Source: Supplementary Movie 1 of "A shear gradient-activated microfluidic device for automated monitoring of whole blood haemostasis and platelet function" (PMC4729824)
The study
The authors built a device with small parallel channels (200 µm wide, 75 µm high) that mimic narrowed (stenosed) arterioles. They perfuse whole blood through it and test whether a clotting time can be derived from the pressure across the device.

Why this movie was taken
It is part of the basic description of the dynamics inside the device, used when building a mathematical model. Human whole blood with a typical therapeutic heparin dose (0.75 IU/ml, an anticoagulant) flows at a rate giving a wall shear gradient of 4,375 per s per mm. According to the text, the view is where blood enters a post-stenosed region, where flow decelerates. Green is Alexa Fluor 488-labelled fibrinogen, which also marks fibrin made from it; blood cells and platelets are not labelled in this movie. Each frame is 4 x 1 wide-field tiles (10x objective) stitched together, so straight seams may show. Frames are stated to be 1 min apart, played at 7 per second; some frames in the file appear repeated. No clock or scale bar is known; flow direction is not stated.

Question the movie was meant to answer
How does the fibrinogen/fibrin signal in this region behave over time under flow?

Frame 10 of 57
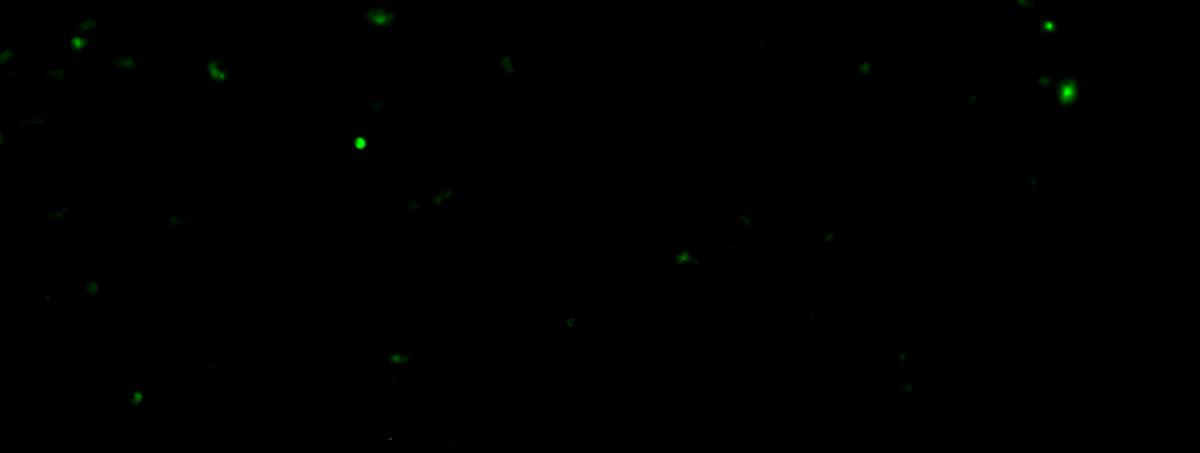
The system is flowing human blood about to be tested for its ability to clot. Plasma carries soluble fibrinogen; when coagulation generates thrombin, thrombin cleaves fibrinogen into monomers that polymerise into fibrin fibres. Platelets work in parallel: in other high-shear systems they are captured by von Willebrand factor, become activated, bind fibrinogen through integrin αIIbβ3 and offer a membrane on which more thrombin forms. Flow delivers these reactants but also washes away thrombin and pulls on deposits. Where blood decelerates beyond a narrowing, platelet aggregation is known to be favoured. Heparin speeds antithrombin's inhibition of thrombin and factor Xa, so it should slow fibrin formation without fully preventing platelet adhesion. The movie asks whether, and how, fibrin builds up against these brakes.

At this point the blood has formed no continuous clot: labelled fibrinogen is concentrated only in sparse, separate foci, most of them faint until brightened, with no fibres or network joining them. These are probably early deposits, either fibrin or fibrinogen bound to small platelet aggregates, but unlabelled platelets leave that open. One frame cannot show whether the foci are anchored or drifting past. The dark areas between them still carry flowing plasma, whose dissolved fibrinogen is evidently too dim to register at this display setting.

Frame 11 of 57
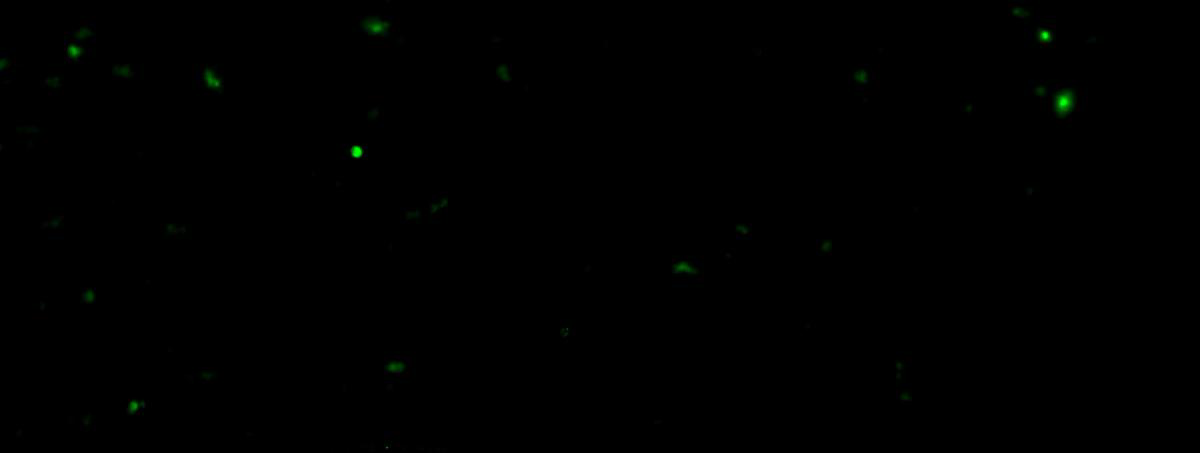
The deposits are holding against the flow. The same foci keep the same arrangement one minute later, which settles the question left open earlier: most are anchored to the channel surface rather than drifting past, since blood moving at this rate would have cleared free particles within seconds. The small displacement they share is a stage or stitching offset, not sliding along the wall.

Accumulation is local but widespread. Most established foci gain signal in this minute, typically by about a fifth, and a few barely detectable spots become distinct. One compact round focus does not change, so the gain is unlikely to come from display or focus alone. Each growing deposit is probably capturing more fibrinogen from passing plasma, through αIIbβ3 on activated platelets, local fibrin polymerisation, or both; this label cannot separate them. No fibres bridge the gaps, consistent with heparin and washout keeping thrombin activity low between deposits, though thrombin is not measured here.

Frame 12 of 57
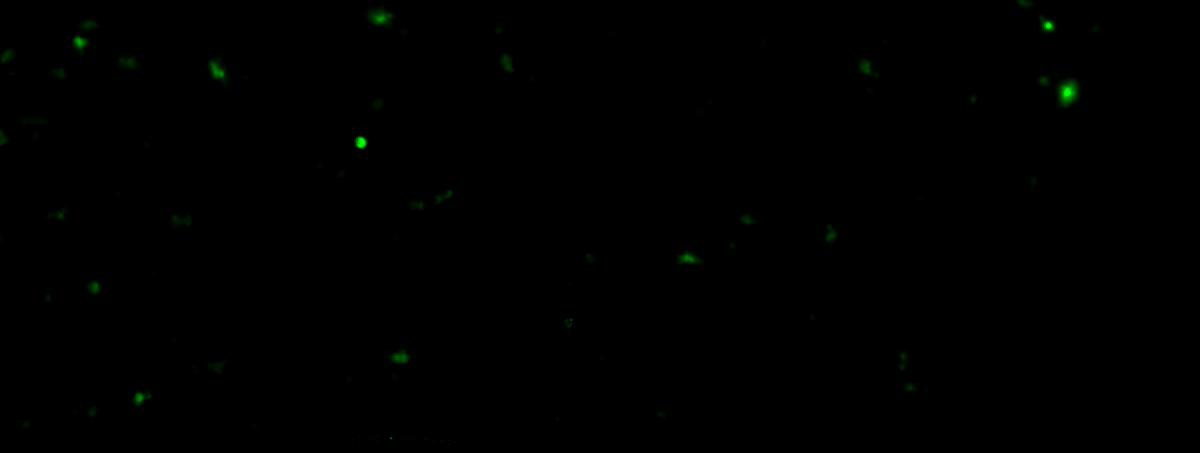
The deposits stay anchored and keep growing at many sites at once. Nearly every focus from a minute ago is still in place relative to its neighbours, and most have again gained roughly a fifth in signal, so the rise of the previous minute is a real trend. The largest deposit also gains, and a small one toward the sparse end acquires a second lobe. A few new faint foci appear in formerly empty gaps. These additions may be newly captured platelets coated with fibrinogen, or short patches of fibrin on an existing aggregate; the faintest are near the detection limit and could still be lost.

The gaps between deposits remain free of detectable fibres. Binding and polymerisation therefore still appear confined to surface-held sites, where reactants can be retained. Heparin and washout probably keep thrombin from spreading enough to join them.

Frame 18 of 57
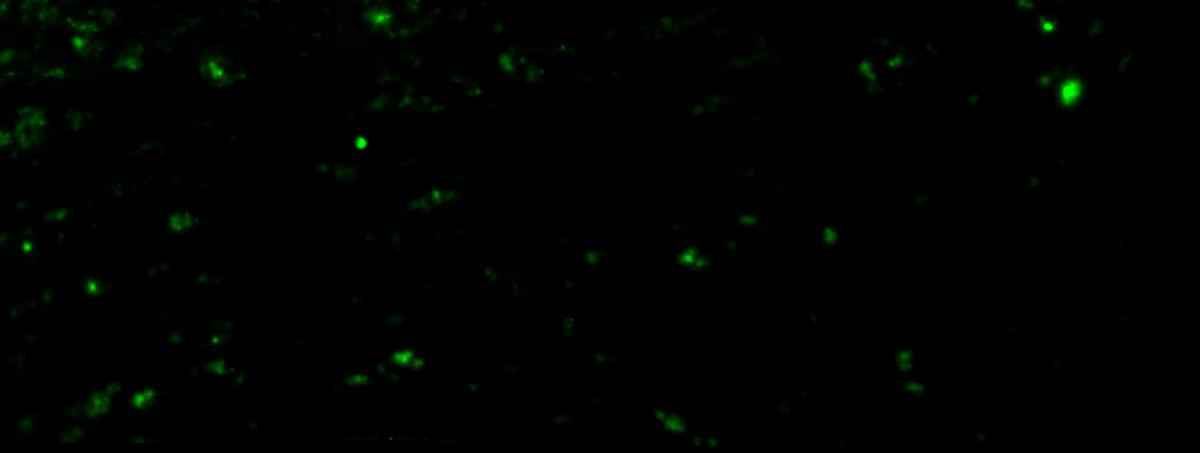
The system has moved from steady growth at existing sites to recruiting many new ones. Detectable foci roughly triple in these six minutes and total signal nearly quadruples. New deposits appear mainly in the later part of this interval, most densely toward one end of the field and beside one side wall, while the opposite end stays sparse. The older foci hold their places, and several become lobed clusters. One compact round focus barely changes, so it may be an inert particle or a site that no longer captures fibrinogen.

This acceleration suggests positive feedback: activated platelets capture more platelets and fibrinogen, and their membranes support thrombin formation. Local flow probably sets the uneven pattern, but flow direction is unknown. Faint slanting streaks now appear in the crowded region, possibly early flow-aligned fibrin or strings of platelets. Attachment is not always lasting: a bright fragment beside the largest deposit is seen for one frame, then is gone, either shed or merely passing. Heparin has therefore not prevented accumulation, though no continuous network has formed.

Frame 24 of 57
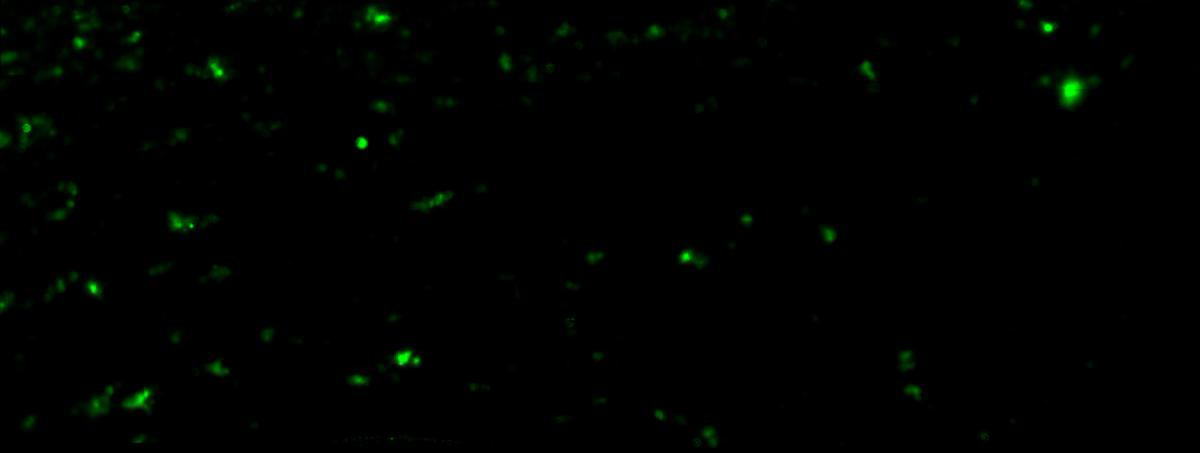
The deposits pass from rapid recruitment into net loss, ending almost where they began. For one to two minutes recruitment continues: speckled deposits crowd one corner of the dense end and the adjoining side wall, and total signal rises by about a quarter. The weaker deposits are then lost minute by minute, so that by the end the gain is nearly gone and more than a third of the foci present at the start can no longer be found. Some losses are sudden: one lobed deposit near a side wall loses its bright part while a neighbour just beyond it grows, a small bright focus in the crowded end disappears, and one of a close pair near a side wall vanishes. Flow probably shears off weakly held aggregates, though a piece could also have moved and re-attached. The compact round focus keeps its size and sharpness, so defocus alone does not explain the decline.

The survivors are consolidating. Several clusters become brighter and more compact, one turns into a continuous elongated strip, and the largest broadens slightly. Platelet contraction and local fibrin could both explain this. Separate spots along the side wall replace the faint streaks there, which makes stable fibrin fibres an unlikely reading of those streaks. Heparin and washout probably still keep fibrin from linking the deposits.

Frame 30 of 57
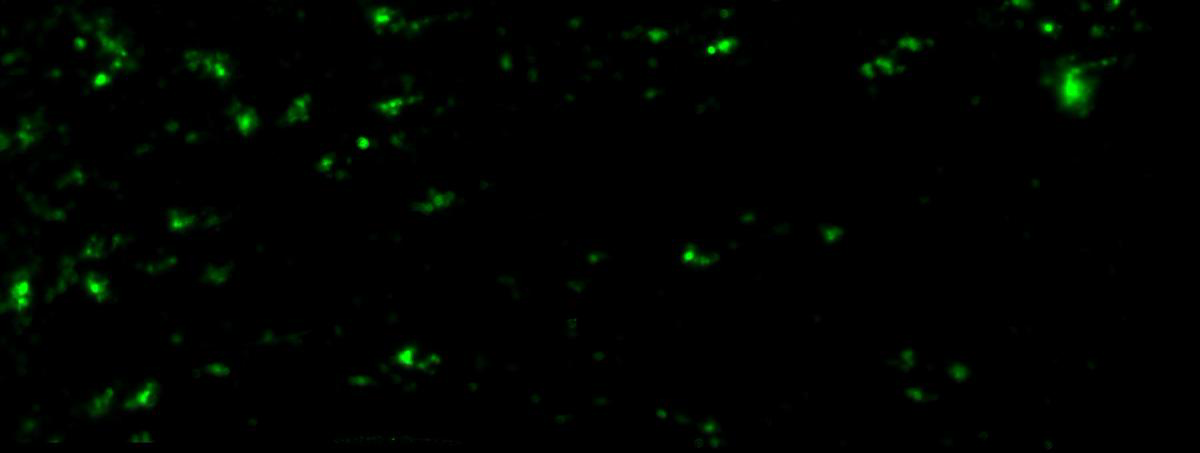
Deposition has picked up again, raising total signal by about four-fifths, now as larger aggregates that come and go rather than single small spots. Fine speckles briefly crowd the dense end and its side wall, then largely clear within two minutes; they were probably weakly tethered platelets with bound fibrinogen, though a focus change could also sharpen them. Larger clusters then appear abruptly. Several vanish a minute later, while others persist, including a bright one at the edge of the crowded end. Aggregates shed nearby may supply some of these, but one-minute sampling cannot trace them.

The survivors also grow directionally. The largest deposit broadens and sends out a thin, beaded extension, and several others lengthen toward the sparse end. There, a new deposit appears beside an intact pair and shifts slowly the same way, as if dragged or remodelled. Flow therefore probably runs from the crowded to the sparse end, with platelets or fibrin accumulating downstream of anchored aggregates. Still no network joins them.

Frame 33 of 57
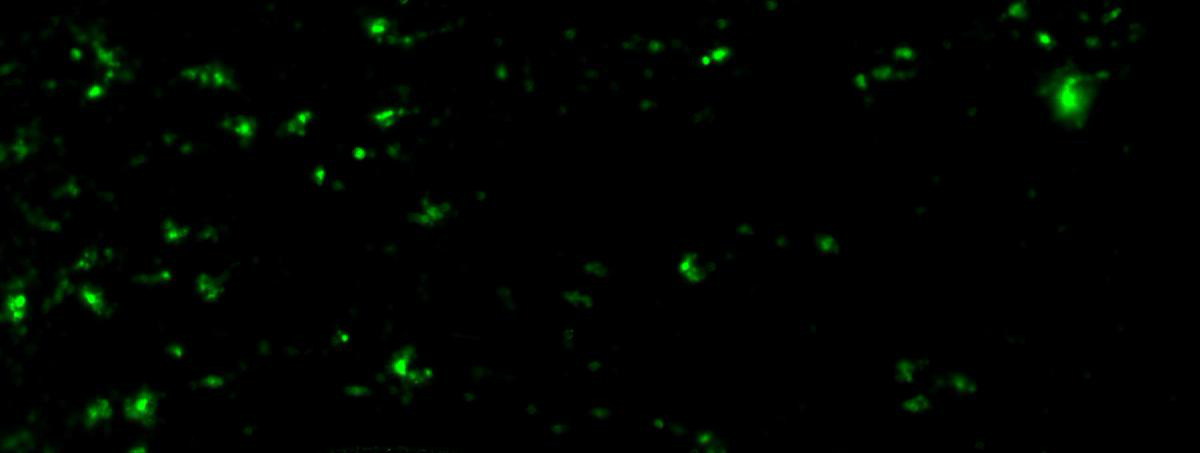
The deposits are now mostly growing and remodelling in place, with much less of the arrival and loss of whole aggregates seen before. Nearly all clusters keep their positions relative to one another; the shift they share in the last minute is again an imaging offset. In the crowded region, one dim patch fills out over the first two minutes into a lobed cluster, and its neighbour lengthens obliquely. The largest deposit also broadens, as do several others. Each probably adds platelets and captures fibrinogen at its edges, perhaps with some local fibrin, though slight defocus could add to the broadening.

Growth is less directional than before. The mid-field deposit loses its tail and becomes a compact crescent, either because flow stripped the tail or because platelets contracted it, so the flow direction inferred from such tails remains tentative. Late in the interval, a small focus in the gaps brightens abruptly, so capture has not stopped. No fibres bridge the deposits.

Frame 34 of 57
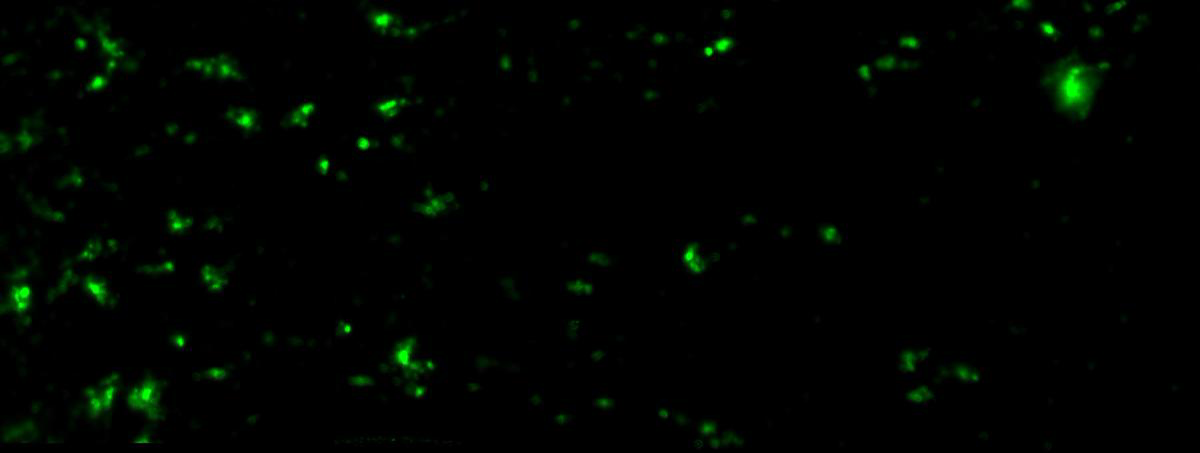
The deposits are nearly steady over this minute, with growth confined to a few already established sites. In the crowded region near one side wall, one of two neighbouring clusters brightens and gains a lobed arm that is too large to come from the offset the whole field shares. Its neighbour fills out slightly, and a small focus becomes distinct beside another large cluster farther along. This probably reflects activated platelets at the aggregate edge catching passing platelets and fibrinogen, although local fibrin formation or capture of a fragment shed elsewhere would look the same.

Almost every other deposit keeps its shape and relative position, including the mid-field crescent and the largest deposit, whose broadening has paused. No large aggregate is lost, so attachment currently withstands the flow. The two growing neighbours remain separate and no fibres cross the gaps, so accumulation still appears local, as expected if heparin and washout limit thrombin's reach.

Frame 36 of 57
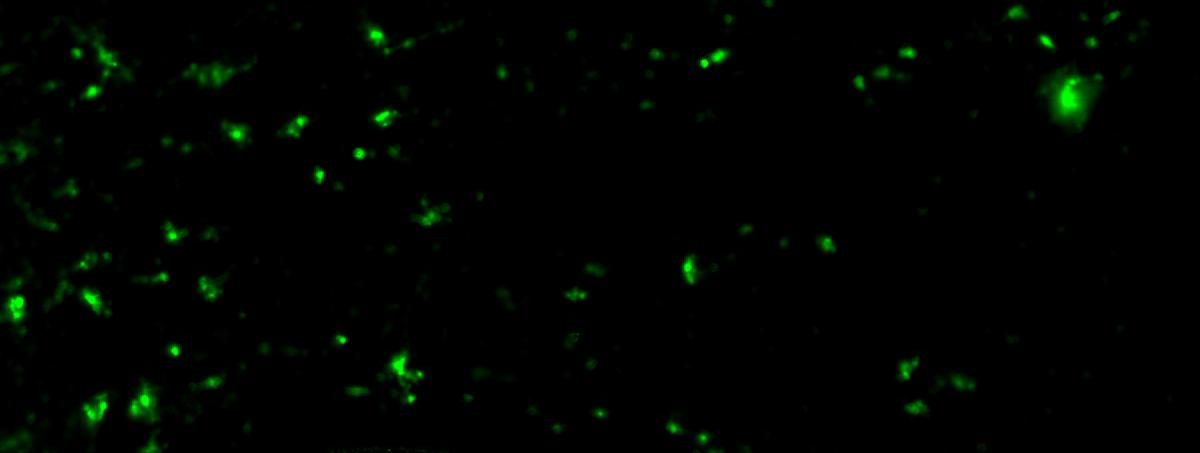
The deposits stay anchored but compact, so total accumulation pauses. Of the two neighbouring clusters near the side wall at the crowded end, the one that had grown most draws in its outline by about a fifth over two minutes, while its bright core enlarges by about a third and its total signal falls only slightly; the other thins a little too. Most of the material gained at frame 34 has therefore been kept. Contraction by platelets fits this better than stripping by flow, since platelet aggregates do contract under shear gradients (PMC6416331), though slightly sharper focus and some shedding could contribute. The mid-field crescent likewise tightens into a narrow, upright deposit.

Some sites still gain material. In the last minute an elongated cluster near the opposite wall extends a thin tail toward the sparse end. Near the side wall, a small focus disappears as its dimmer neighbour, slightly nearer that end, brightens, perhaps by a short slide or re-attachment. Both fit the tentative flow direction. The largest deposit broadens slightly, and no fibres bridge the deposits, so fibrinogen accumulation remains local.

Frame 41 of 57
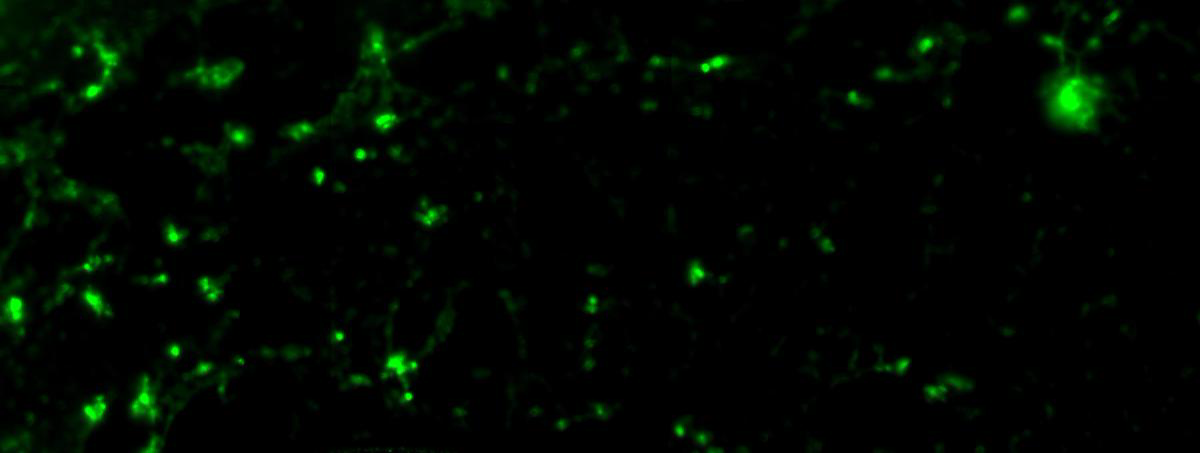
The system has crossed from isolated deposits to local networks. Within the first two minutes, faint strands join several clusters near one side wall into a branched web, and others appear among deposits at the crowded end. They persist and strengthen through the interval, unlike the earlier fleeting streaks. Later, beaded strands emerge mid-field and beside a large cluster near the opposite wall. Some may still be strings of platelets carrying fibrinogen, but lasting, branching bridges are better explained by fibrin. Thrombin probably now outpaces heparin-boosted inhibition and washout near aggregates, where platelet membranes support its production and deposits slow the flow. Those brakes therefore delayed bridging rather than preventing it.

The largest deposit broadens and gains thin links to foci by its nearby wall. Most anchors hold, although a few sparse-end deposits shift or dim. The strands run in several directions, many across the presumed flow, so the inferred flow direction stays tentative. No network yet spans the field.

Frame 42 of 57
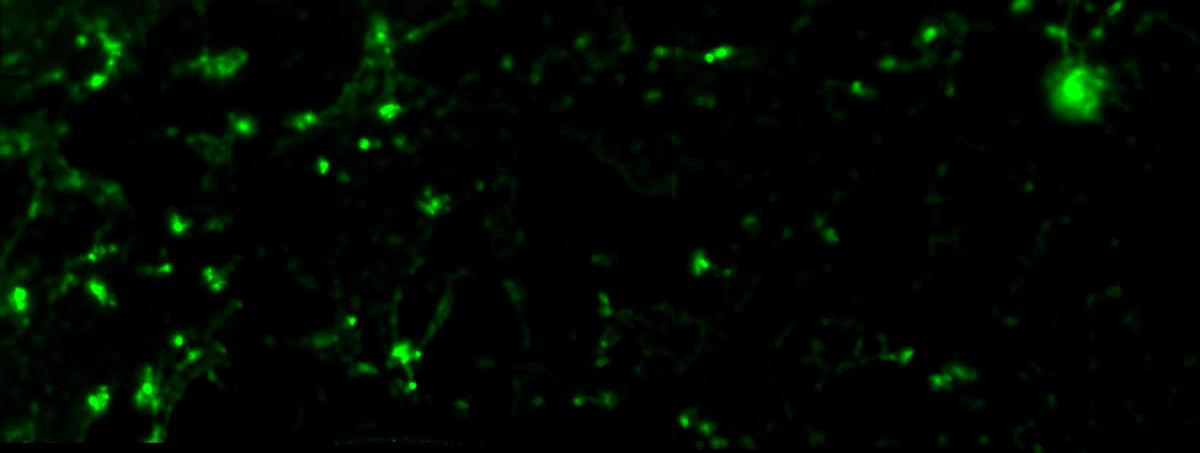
Fibrin is probably spreading into the open mid-channel while the deposits already present hold steady. Faint beaded strands now curve and branch between the mid-field foci, and loops appear beside the clusters near the opposite wall, in gaps that were nearly empty a minute ago. Their branching fits thrombin-driven polymerisation, seeded where activated platelets are already attached, but strings of platelets remain possible and the newest strands still need to persist.

The network is also under load. Near that wall at the crowded end, the dim strand between two clusters no longer spans the gap: its remnant lies closer to the sparse-end cluster, while the material left behind gathers into a short branched tuft. Flow probably broke or detached a weak bridge, and the displacement fits the tentative flow direction. The bright clusters keep their relative positions, and the largest deposit and its links hold. Bridges are thus forming faster overall than they are lost, despite heparin.

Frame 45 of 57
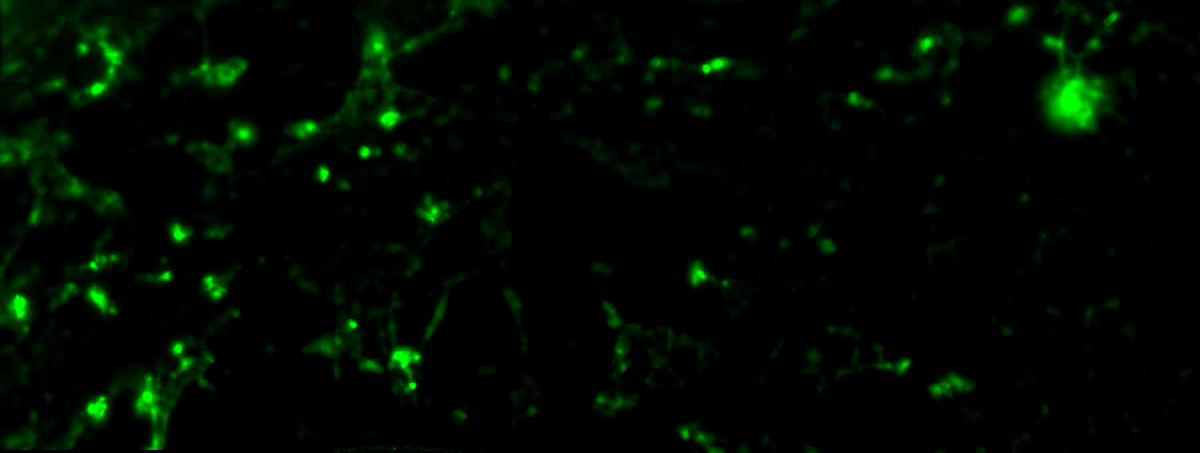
The network has slowed its spread and is being tested by flow, with most of its framework holding for three minutes. The branched web near one side wall, the links from the largest deposit to its nearby wall, and most of the faint loops that had just entered mid-channel all persist. That durability strengthens the case for fibrin over passing platelet strings, although this label still cannot prove it.

The weaker parts are being rearranged. Near the opposite wall, a beaded mid-field strand bends, its lower part displaced toward the sparse end, while two small deposits beside it give way to one broader cluster on that same side. Flow probably dragged and gathered flexible, partly anchored material, in line with the tentative flow direction, though platelet contraction could contribute.

New growth is limited. In the last minute a faint arch rises between two bright aggregates near that same wall at the crowded end, in a gap that was dark before, so thrombin may be gaining ground there first. Elsewhere few new bridges appear and the largest deposit barely changes; the faster bridge formation inferred at frame 42 has not continued. Heparin and washout may again be nearly balancing fibrin growth over most of the field.

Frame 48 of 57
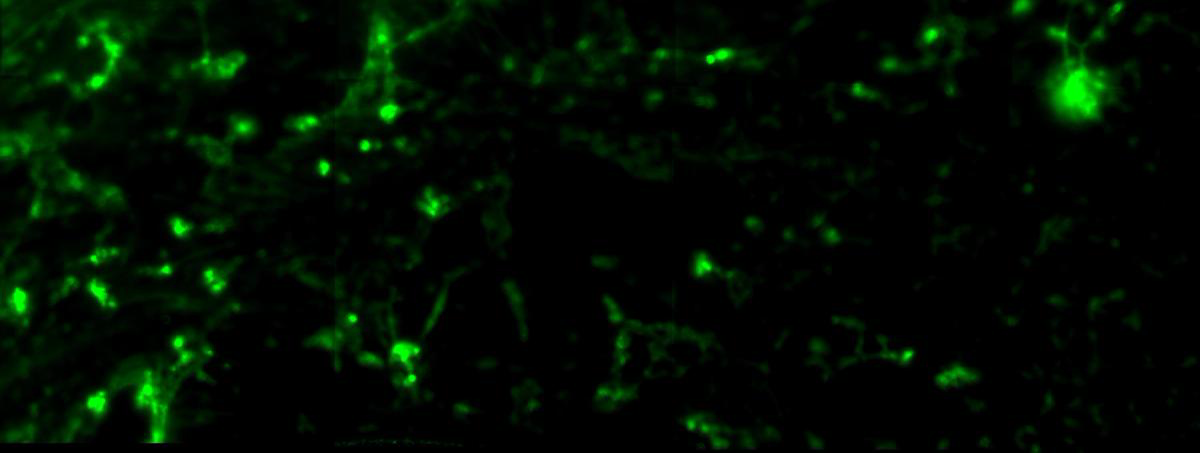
Fibrin is probably spreading again, now as long, flow-aligned fibres rather than short bridges, so the pause at frame 45 was brief. In the crowded region, faint curved bands appear in the first minute within gaps that were nearly empty, then lengthen and strengthen over the next two minutes. They run mostly along the channel past the existing clusters, and similar faint strands extend into mid-channel. In other flow systems, fibrin polymerising under shear aligns this way. The bands support the inferred flow axis, but not which way blood moves along it.

The bright aggregates barely change and keep their relative positions, so new material is going mainly into the gaps. The bands and growing haze look soft, perhaps because fibrin lies above the focal plane, reaching into the lumen. The mid-channel loops and the largest deposit's links also persist, and small faint patches become clearer toward the sparse end. Thrombin activity therefore probably again exceeds what heparin and washout can suppress, most strongly where deposits are dense.

